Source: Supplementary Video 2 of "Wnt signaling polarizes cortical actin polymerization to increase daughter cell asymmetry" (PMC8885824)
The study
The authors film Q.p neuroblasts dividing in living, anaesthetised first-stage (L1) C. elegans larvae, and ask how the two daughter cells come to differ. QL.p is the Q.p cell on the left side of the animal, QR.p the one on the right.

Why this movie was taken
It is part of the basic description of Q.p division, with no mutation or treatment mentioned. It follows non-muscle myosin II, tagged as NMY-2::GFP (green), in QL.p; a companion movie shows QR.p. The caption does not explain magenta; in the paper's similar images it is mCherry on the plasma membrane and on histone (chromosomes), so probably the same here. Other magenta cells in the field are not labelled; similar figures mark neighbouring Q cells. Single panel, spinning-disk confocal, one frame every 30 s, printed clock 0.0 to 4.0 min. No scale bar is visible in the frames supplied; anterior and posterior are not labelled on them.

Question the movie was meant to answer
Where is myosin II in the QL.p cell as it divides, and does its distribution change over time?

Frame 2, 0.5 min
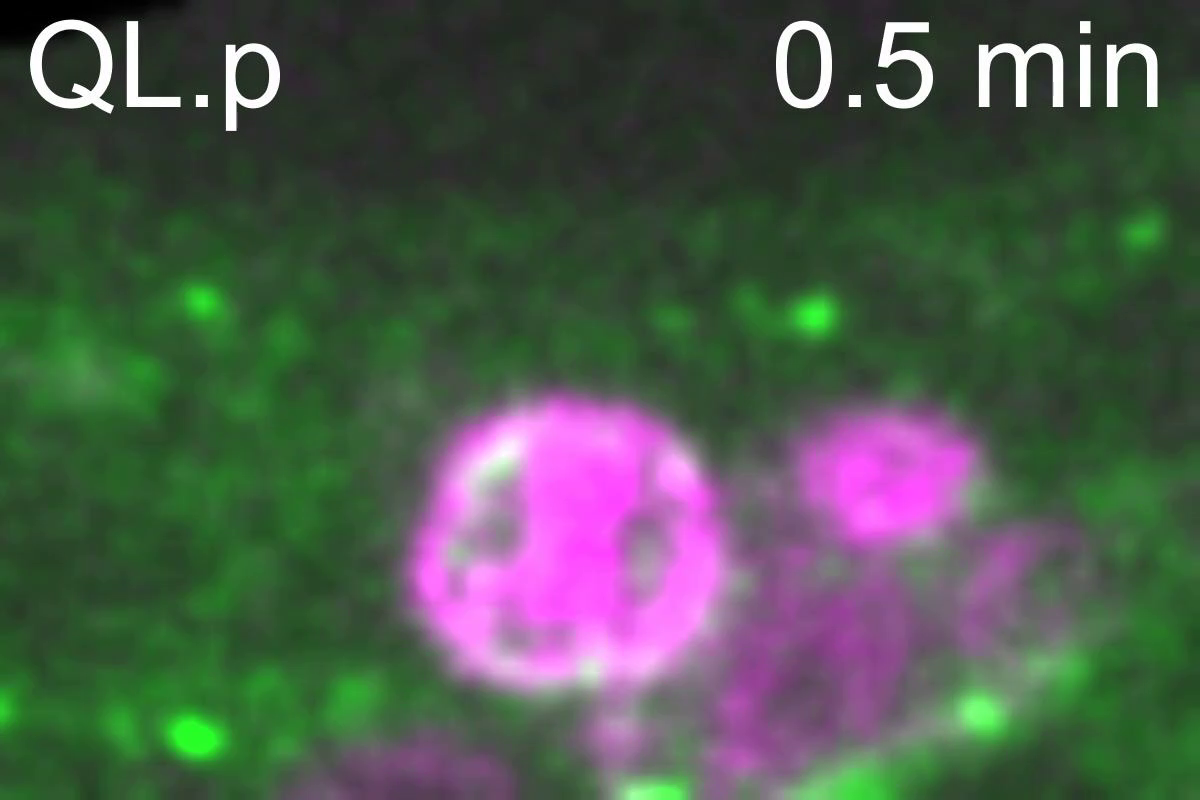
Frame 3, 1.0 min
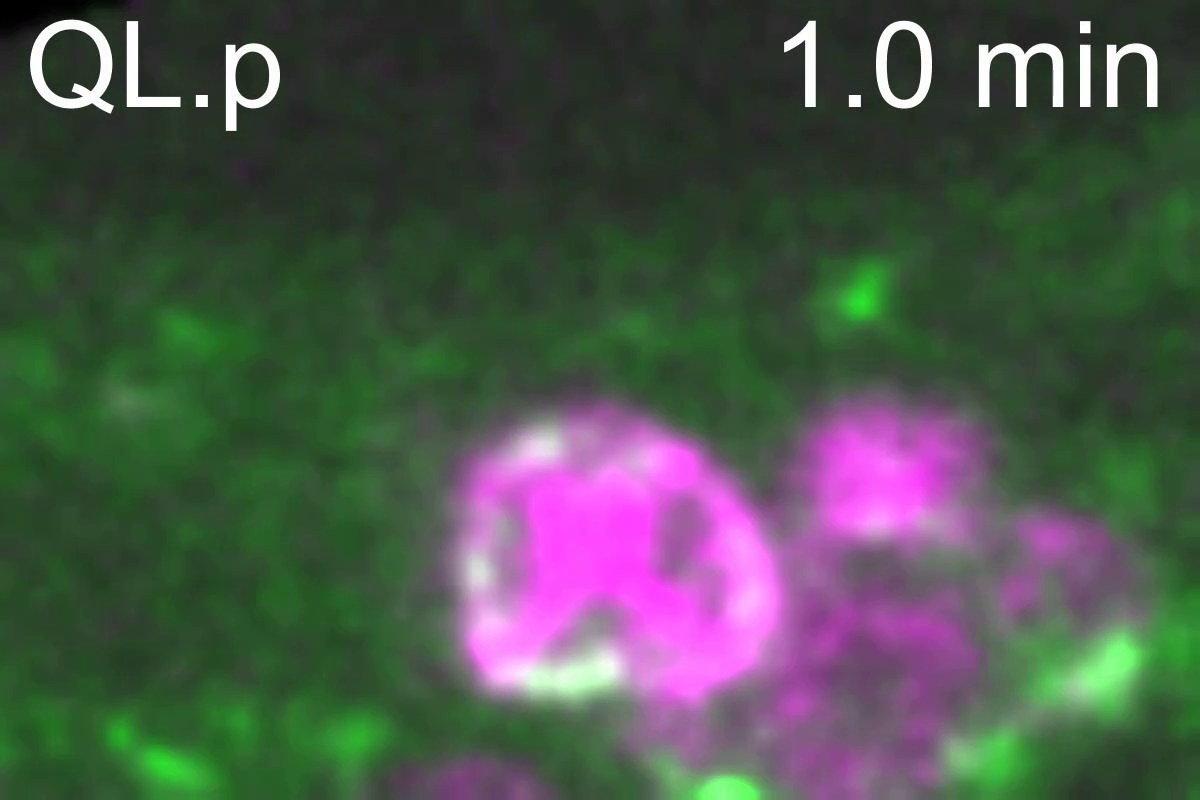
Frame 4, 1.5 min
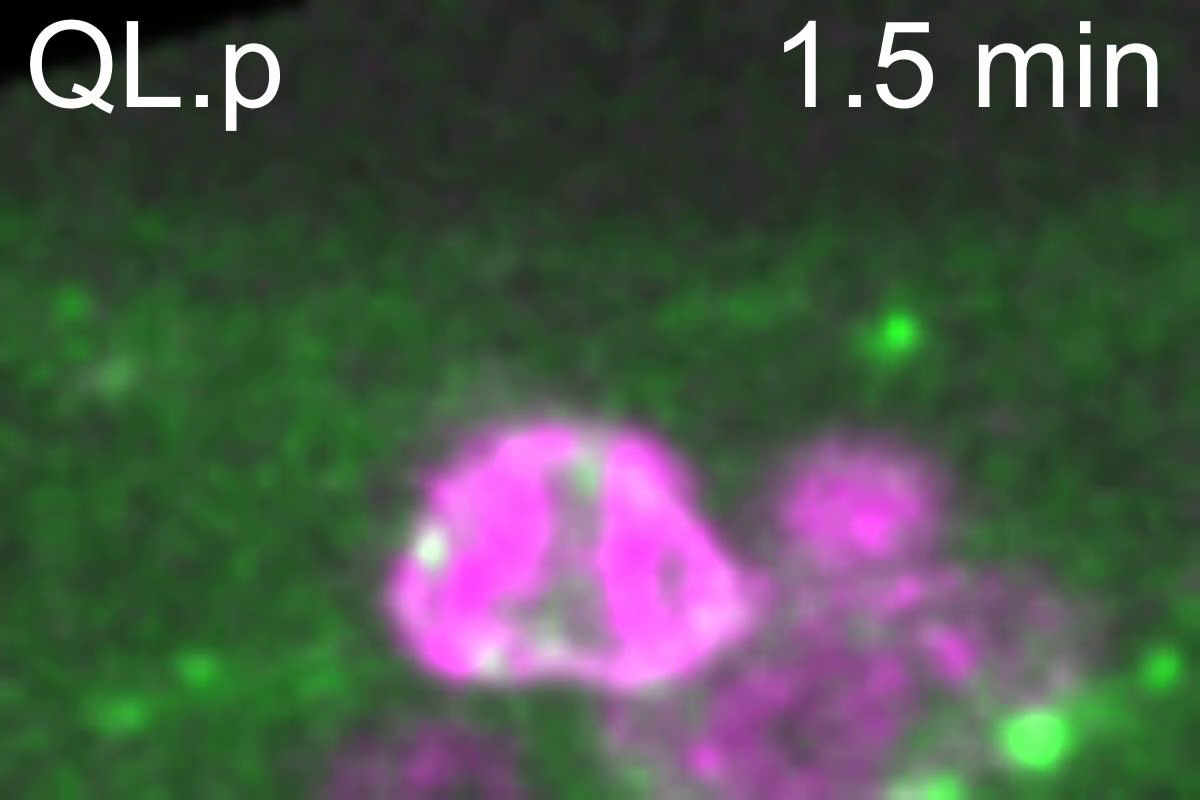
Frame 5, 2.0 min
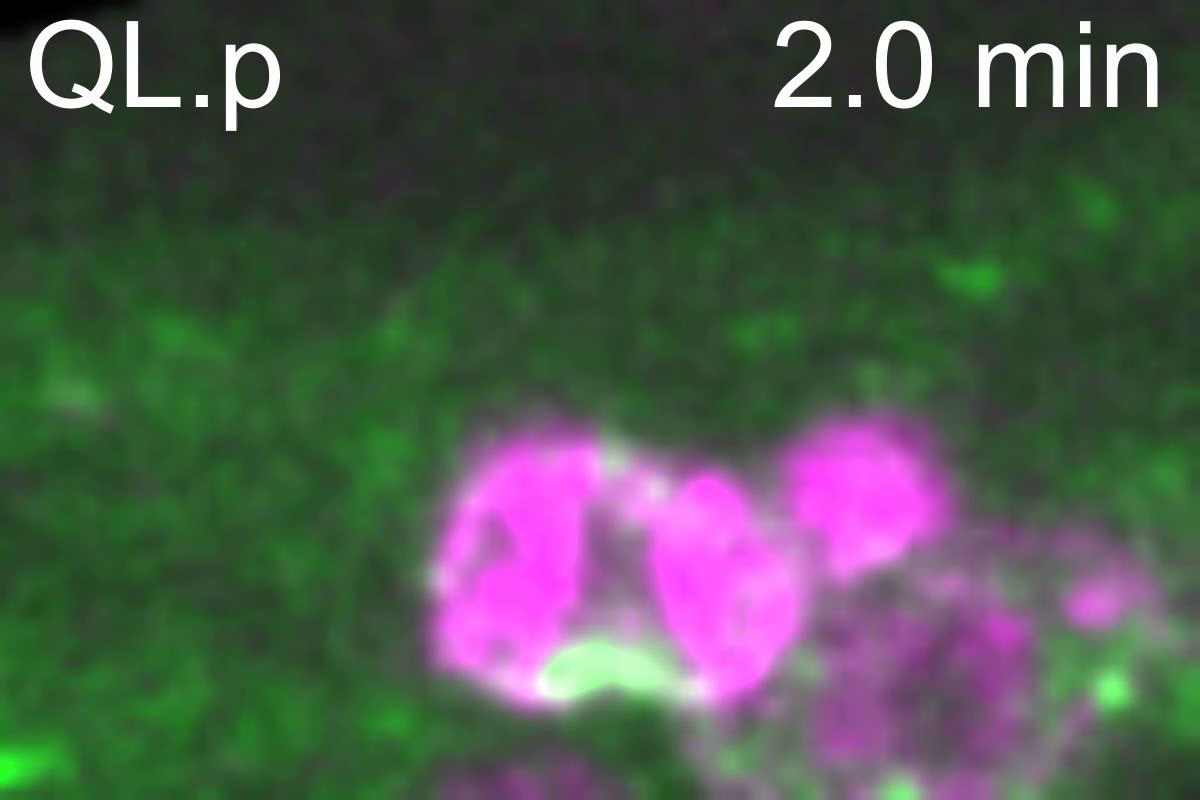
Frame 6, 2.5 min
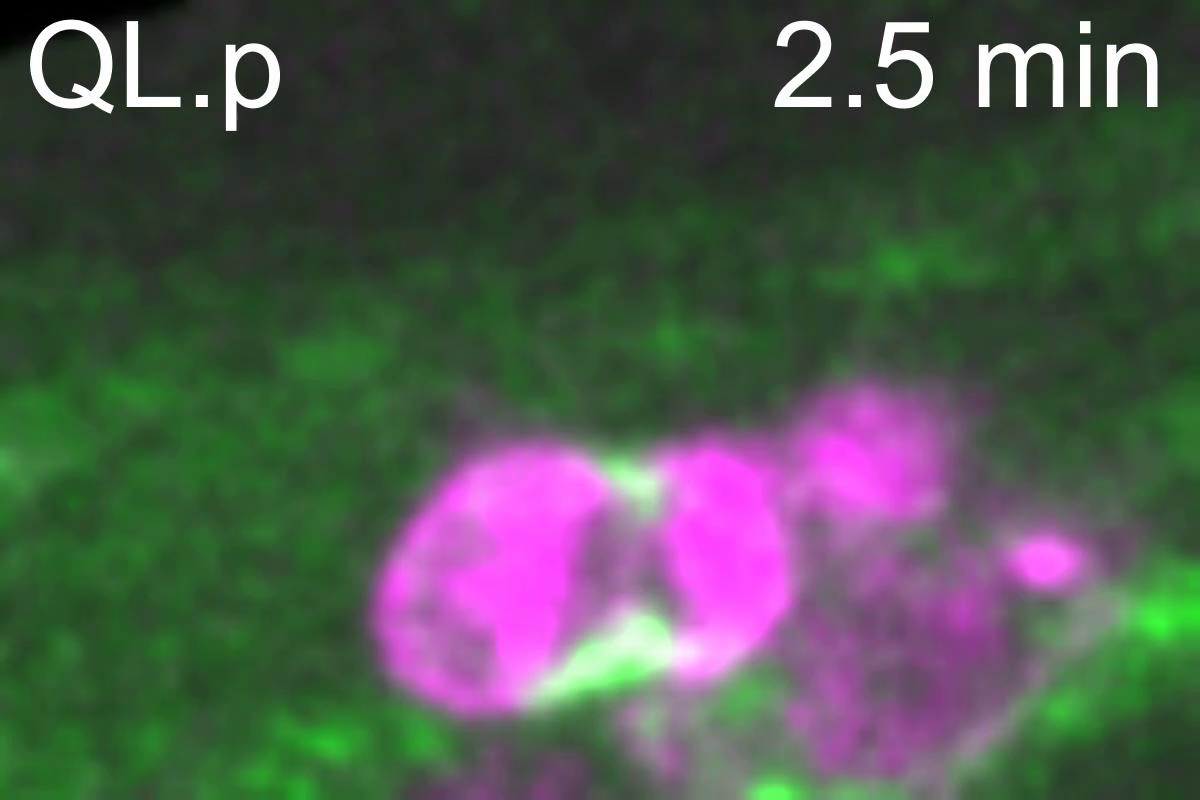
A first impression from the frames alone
NMY-2 sits on the future larger half first, then leaves it before that half expands. Seen: a patch lies on this shoulder at 0.5 min, shoulder and pole are brighter than the opposite pole at 1.0 min, one spot remains at 1.5 min, the pole is not enriched at 2.0 min, and it extends by 2.5 min. Established: in Drosophila neuroblasts, earlier loss of myosin from one pole lets that pole expand. Inference: a timed release of cortical tension at this pole could license expansion, so the relevant asymmetry would be when myosin clears and averaging over the division could hide it. The companion QR.p movie is noted to have a similar early patch. Chance cortical foci remain possible because the bias lasts only two or three frames.

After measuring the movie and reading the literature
Myosin briefly favours the future larger half
In 2 of 2 filmed worm neuroblasts, the motor protein myosin II was briefly stronger on the end that would become the bigger daughter and had faded there before that end swelled most, but only one frame per cell stands clear of the noise, a later line-scan study found no significant bias, and whether the fading causes the swelling is untested.

A Q.p neuroblast makes a large anterior and a small posterior daughter. The source paper attributes the growing difference to branched actin on the anterior cortex and says of myosin only that it lies evenly around the furrow. The first reader saw myosin on the future large side, leaving before that side expands.

Limits first. Cause cannot be tested: nothing in these movies manipulates myosin. Thirty-second sampling cannot settle which pole clears first. The nearest study, phase-by-phase line scans of endogenous NMY-2, found no significant Q.p asymmetry, and its raw averages hinted at the opposite side.

In QL.p the poles match at 0 min. At 1.0 min the left exceeds cytoplasm by 85 units, the right by 35. At 0.5 and 1.5 min the sign is the same but within tissue variation, and at 1.5 min it is one spot. Even at 1.0 min, 19% of axis rotations do as well. By 2.0 min the poles match; from 3.0 min the right is slightly brighter. The left half then jumps, area ratio 1.04 to 1.45 between 2.0 and 2.5 min, although both halves had lengthened slowly before.

QR.p is stronger. A broad anterior sheet stands at 121 against 49 at 0 min, about twice the tissue maximum in raw difference; at 0.5 min the difference is back inside it; at 1.0 min the poles match. The area ratio then rises from 1.49 to 2.69, but it was already 1.42 at the start. So side and order agree in 2 of 2 cells, with one clear frame each.

The fly-style mechanism is not shown. There, apical myosin clears before basal; here the expanding pole leads in 0 of 2 cells, and a fly-like lag would be hardly resolvable. Generic removal of polar myosin in anaphase accounts for the loss (abstracts). Actin is the better-supported driver: in one QL.p its bias is present at 2.5-4.0 min, though weak at 2.0 and gone at 4.5 min, and losing WVE-1 cuts the size ratio from 2.7 to 1.2. That myosin shares the actin domain is inference.

Larger-side myosin is already known in the NSM neuroblast and one-cell embryo. What is left as new is a brief bias in two cells. nmy-2 mutants do mildly reduce Q.p asymmetry, so a role is possible but unlocated.

Deciding test: 5 s scans of both poles, aligned to anaphase onset, in many Q.p cells with myosin and actin together. A patch falling randomly on either side would end the finding; simultaneous clearing would end only the release idea.

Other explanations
1. Chance cortical foci or changing focus (about 30%; higher for QL.p alone). For: one QL.p frame passes 95% of tissue noise, patches move between frames, published result null. Against: QR.p has a broad sheet on the same side at 0 min, about twice its tissue maximum.
2. Timed release of tension at the future larger pole licenses expansion, as in fly neuroblasts (about 10%). For: bias ends before the largest growth step in 2 of 2 cells. Against: in 0 of 2 cells does the expanding pole clear ahead of the other; both reach a similar level, and the QL.p right pole is lowest at 1.5 min (14, back to 29 at 2.0 min, so not a firm order). Slow QL.p lengthening and QR.p size asymmetry precede clearance. The fly lag is about 30-45 s (apical 15 s after anaphase onset, basal 45 s later), hardly resolvable here. In the source paper wve-1 loss lowers the size ratio from 2.7 to 1.2, so branched actin is required; this does not exclude myosin.
3. QR.p patch is a leftover of the migrating front or a neighbour contact (about 5%). For: QR.p migrates, interphase F-actin marks its front, and membrane lies beyond the patch. Against: QL.p does not migrate yet has a weaker bias on the same side.

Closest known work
Nearest opened: PMC11125515 (2024), endogenous NMY-2::GFP in QL.p, line scans modelled by phase. Same protein and cell; no significant Q.p asymmetry at metaphase, anaphase, telophase or cytokinesis; nmy-2(ts) mildly reduces Q.p size asymmetry. Left as new: only a short larger-side bias around anaphase onset in 2 cells, which phase binning could dilute. Its per-phase table and figures were not viewed.
PMC7527206 (opened): NMY-2 cortically asymmetric in the NSM neuroblast; PMC11125515 places it on the larger-daughter side. Same kind, different cell.
PMC10331462 (opened): fly neuroblasts, apical myosin clears before basal and SCAR-Arp2/3 speeds clearing. Closest mechanism, different animal.
PMC9928585 (opened passages): fly SOP, polarized branched actin controls daughter size, no myosin asymmetry.
PMC5680339, PMC7401816, PMC8490981 (abstracts only): fly apical myosin flow; generic loss of polar actomyosin or myosin.
PMC3032534 (Ou 2010): not available; known only through PMC11125515.

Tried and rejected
- +/-60 degree sectors: after furrowing the right sector includes furrow myosin; late ratios discarded for pole bands. QR.p posterior values from 1.5 min may still include some.
- Division plane for QL.p 2.0 min in a check (668, area ratio 1.93, excess 42/28): cut through the right chromosome mass; replaced by 615 in a check.
- Bleed-through from magenta: rejected; green is dark over bright chromatin.
- Background gradient in QL.p: rejected from outside-pole medians.
- Posterior displacement of the metaphase plate, stated in the paper: not seen in this QL.p plane (left 140, right 173 px), so the plane may be atypical.
- F-actin poles: mask from the green channel with a neighbour touching; approximate.

